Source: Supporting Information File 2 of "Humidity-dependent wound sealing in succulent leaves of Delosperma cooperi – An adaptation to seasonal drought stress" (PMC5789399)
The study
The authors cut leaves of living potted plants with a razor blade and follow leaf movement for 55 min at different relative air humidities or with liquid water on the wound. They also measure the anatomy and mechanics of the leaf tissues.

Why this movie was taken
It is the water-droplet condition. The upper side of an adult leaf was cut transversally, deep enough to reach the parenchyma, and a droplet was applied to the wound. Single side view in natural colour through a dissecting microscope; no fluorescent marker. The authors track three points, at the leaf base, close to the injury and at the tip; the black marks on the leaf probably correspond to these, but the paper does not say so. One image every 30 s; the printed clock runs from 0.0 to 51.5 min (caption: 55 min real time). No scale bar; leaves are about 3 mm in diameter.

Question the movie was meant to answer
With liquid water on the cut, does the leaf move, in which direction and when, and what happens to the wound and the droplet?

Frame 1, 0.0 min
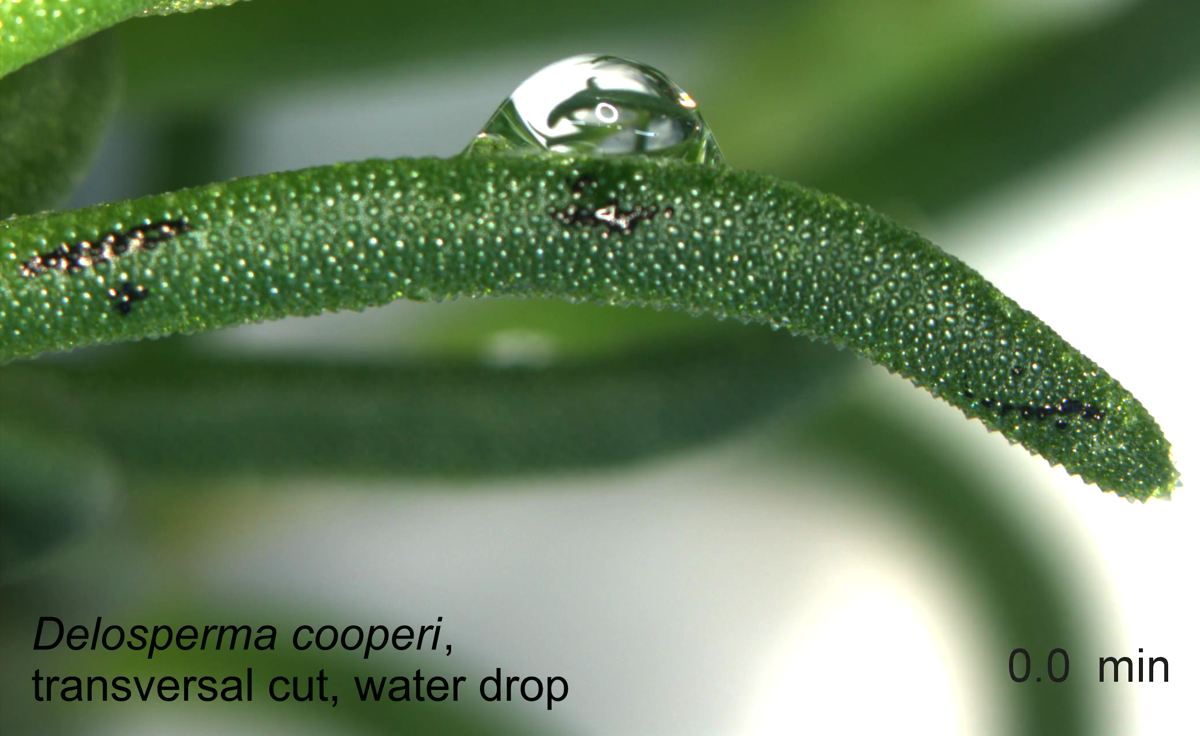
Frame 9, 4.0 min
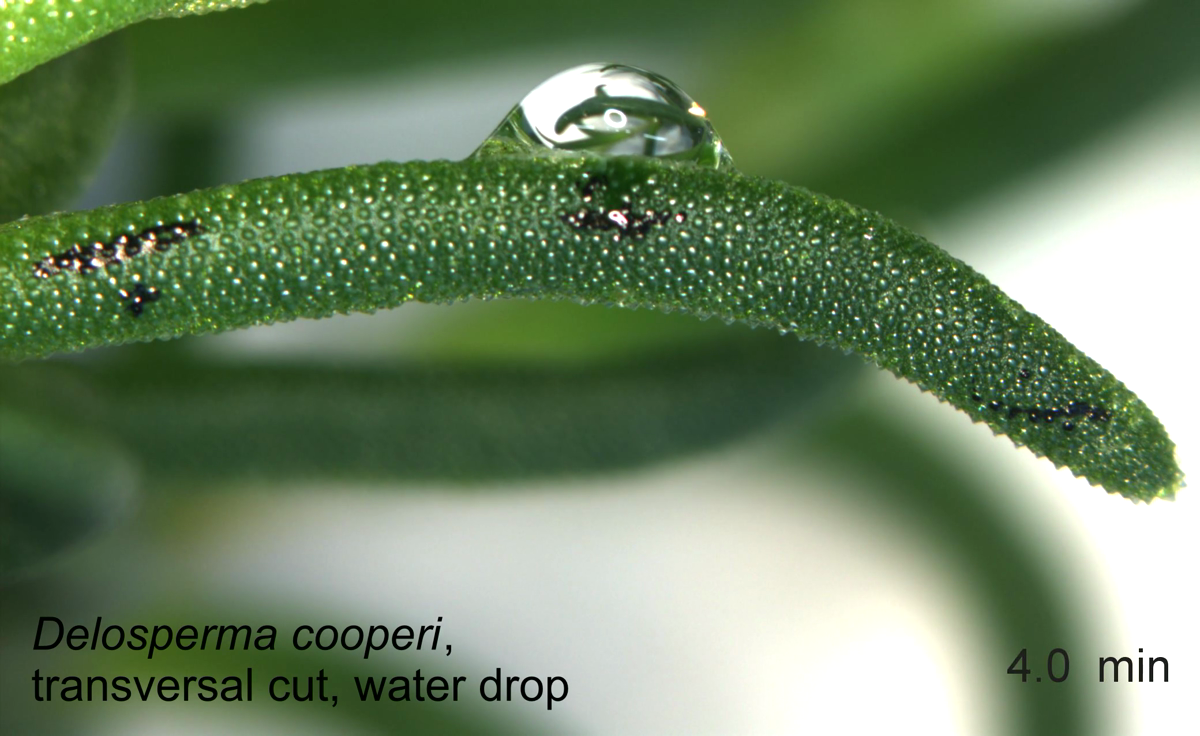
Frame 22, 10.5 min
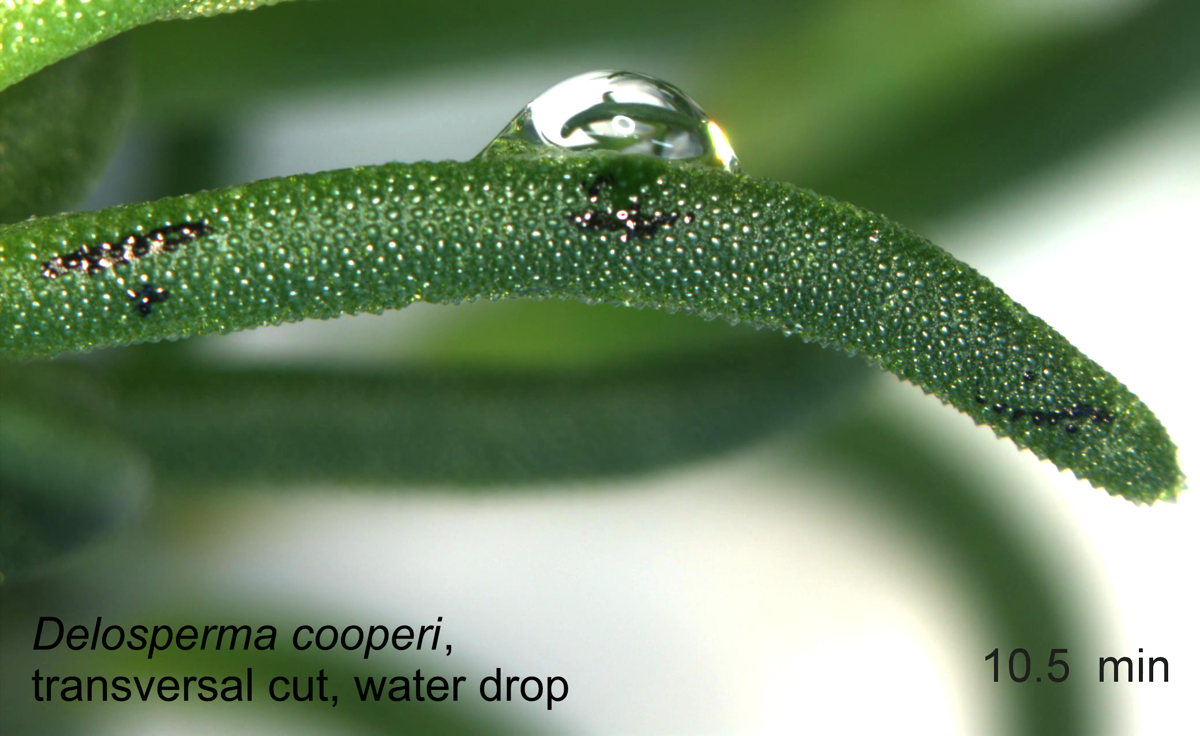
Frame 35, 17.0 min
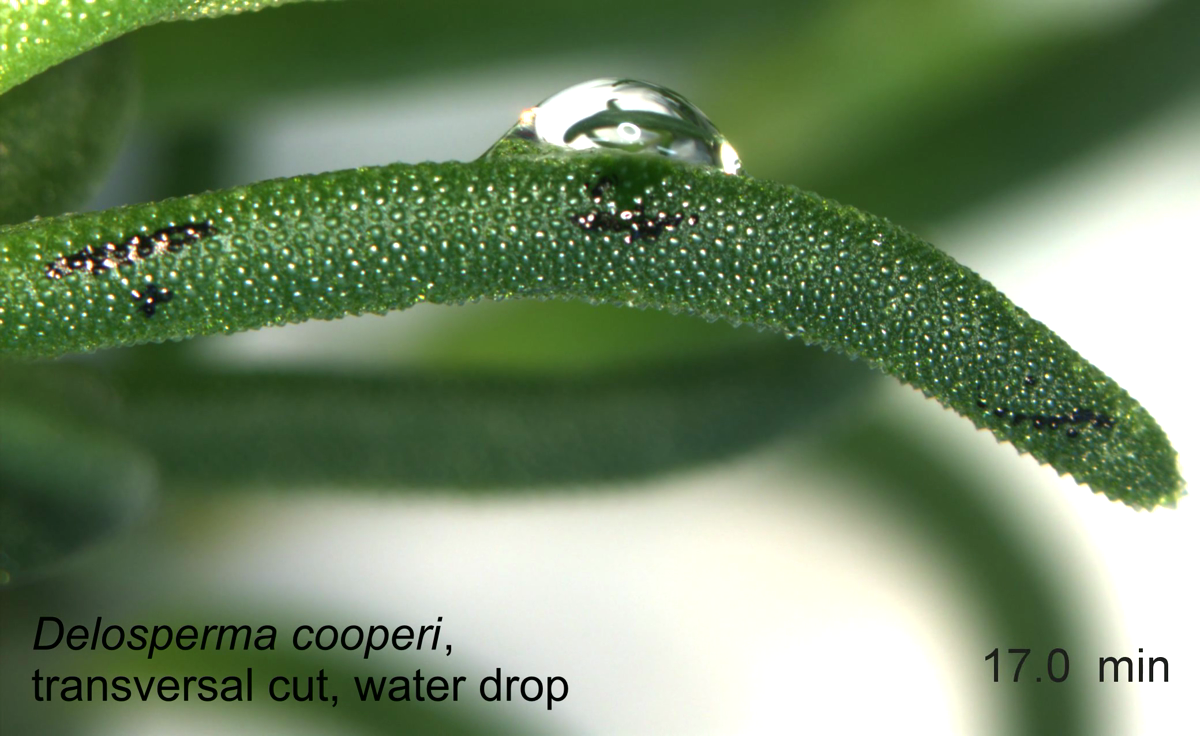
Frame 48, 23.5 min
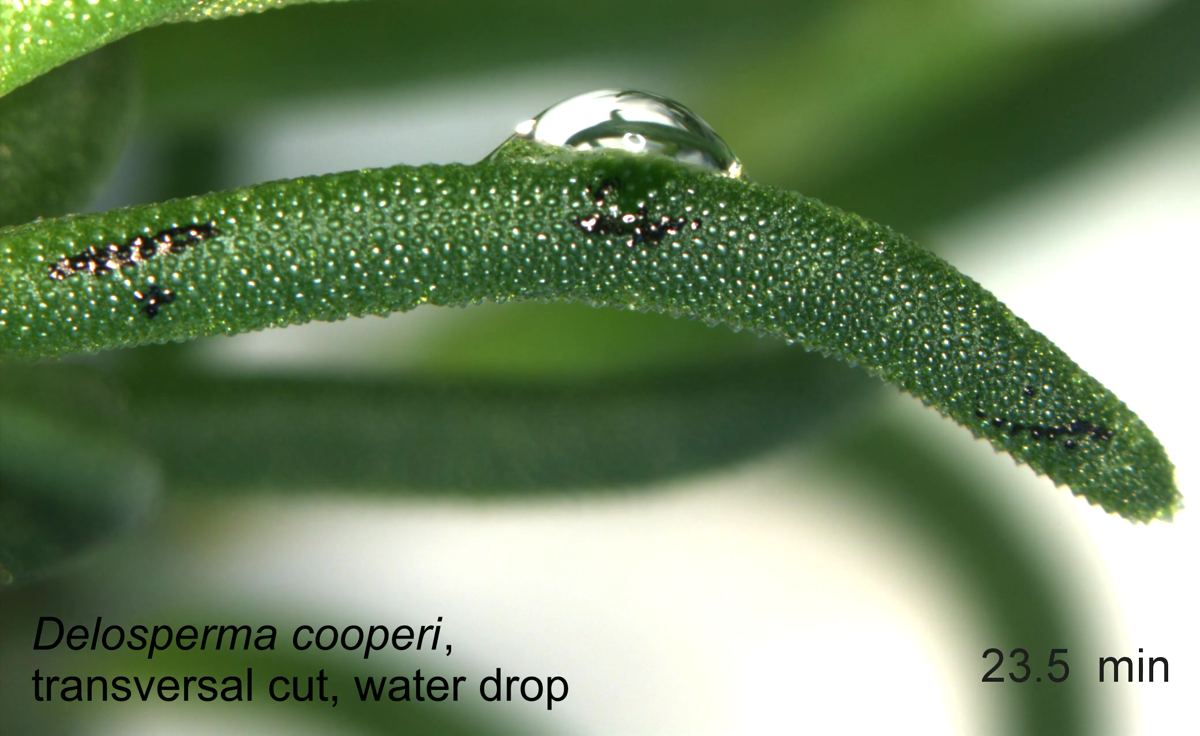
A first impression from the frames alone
The wound flank opens first and the tip turns down later. Seen in frames: the tip barely sinks relative to the shoot for about the first 14-17 min, then sinks fastest between about 17 and 30 min, then slows, so its path is S-shaped. The notes' bead-row measurements put the fastest flank opening in the first 10-17 min, before this. Established knowledge: a cut in this species opens within minutes as prestressed tissues relax, while water moving between cells is usually slower. Inference: two processes may follow each other, elastic stress release at the cut and then swelling of wetted parenchyma. A single creep process with constant load would be expected to start fast and slow down, so a late fast phase fits delayed water entry better. Drift of the shoot and straightening of the outer leaf may hide an early tip movement and so create the lag.

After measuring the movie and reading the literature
Tip delay hides steady bending at the cut
In one filmed ice-plant leaf, cut and wetted, the tip sank late although the cut was bending from the start, because the uncut parts of the leaf straightened for about the first quarter hour and cancelled that bending.

The test that would separate elastic from osmotic opening, an oil or isotonic drop on further leaves, is missing here. Everything below concerns one wetted leaf, with one dry leaf for contrast.

The first reader saw two steps: the wound flank opens, and only later does the tip turn down. Both timings are real. Relative to the leaf base the tip moves under 3 px in 13.5 min, sinks fastest at about 20-25 min, then slows. The flank opens fastest in the first 5 min and has done 62% of its opening by 17 min, against 31% of the three-point whole-leaf angle.

The proposed explanation, elastic release followed by delayed swelling, is not supported. Strain across the cut changes nearly linearly with depth, stretched above and compressed below, so flank opening is the upper part of the same rotation that should lower the tip. From 1 to 14 min the hinge turns down 1.95 degrees while the inner and outer leaf turn back 0.62 and 0.99; the tip segment gains only 0.34. From 14 to 30 min the hinge adds 1.70, the straightening has stopped or reversed, and the tip gains 2.19. The cancellation holds in 5 of 5 segment choices. Rotation measured at the wound slows overall, with no late rise above 6% in 8 of 8 choices. The reader had named outer straightening as a possible confound; here it is the main cause of the lag.

Against this reading: local rotation is nearly flat from 10 to 20 min, wider hinge windows rebound, one segment choice gives slightly more hinge turn at 14-30 than at 1-14 min, and fits with an added late component are better. A weak second process is not excluded. Why the uncut leaf straightens is untested. Tracking error and leaf roll are excluded, but it overlaps with settling of the shoot, and some out-of-plane swing is likely. The dry leaf straightens distally mostly within two minutes, and its hinge closes along an S-shaped course.

In print, Fig. 3g plots the delay: droplet medians stay near zero to 10 min and then go negative; the text credits water uptake supported by pre-stress. A later paper on the species gives elastic opening for 3-5 min before hydraulic closure. What I did not find is a separation of wound bending from uncut-leaf curvature, which the three-point angle of Fig. 5 cannot make. That is a measurement caution, not a new mechanism.

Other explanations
1. Elastic release, then delayed parenchyma swelling (first reader): about 10%. For: high early rate; flat 10-20 min stretch and better two-component fits; PMC7460835 describes elastic opening for 3-5 min. Against: no clear late acceleration at the wound (8 of 8 choices); the dark tissue edge above the wound bead rises 86 to 93 px by 14 min and to 97 by 30 min, so no delayed onset (seen through the drop, refraction possible, threshold failed after 30 min).
2. Projection artefact as sole cause: about 10%. For: the outer leaf shortens about 1.7% in projection between 1 and 17 min, mostly horizontally, consistent with some out-of-plane swing. Against: tracked beads stay within about 1.5 px of the leaf edges at usable columns, so roll is excluded; horizontal foreshortening would make the curve look steeper, not straighter (inference).
3. Shoot drift alone: rejected as sole cause, since the lag is in relative angles within the leaf. But drift may cause the straightening: base speed falls from 2.1 to 0.56 px/min while outer straightening falls from 0.112 to 0.016 deg/min. They then part: drift continues at about 0.5 px/min to 45 min while straightening is zero.
4. Gravity sag: not separable. The paper reports downward sag after saturated salt.
5. Tracking drift: rejected.

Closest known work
Nearest: PMC5789399 (source, opened): same movie; plots the delayed whole-leaf angle and combines hydraulics with pre-stress. Left as new: only the split of that angle into wound bending and opposite straightening of the uncut leaf, in one leaf.
PMC7460835 (opened, passages): same species, ring cut, no water drop; states that stored energy first opens the incision for 3-5 min, then hydraulic flow closes it over about 60 min, with local and whole-leaf contraction. Same two-process idea, but the second phase has the opposite sign.
PMC13312998 (opened, passages): isolated castor-bean pith expands only when it can draw water; questions reading early movement as purely elastic. Different organ, no wound bending.
Konrad et al. visco-elastic model: known only through these papers; not found in the search.

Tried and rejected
Tracker drift; choice of bead row; five hinge windows (wide ones rebound, narrow ones mostly decelerate); five segment sets and eight local row/column sets; axial roll (column 18's upper edge hit the search limit and was ignored); curvature-corrected hinge (decelerates apart from a small bump at 30-35 min; assumes uniform curvature); one- and two-phase fits, not decisive because residuals are autocorrelated; transverse strain beside the wound (mostly shrinkage, at most 1.8%, no late rise matching the tip phase).

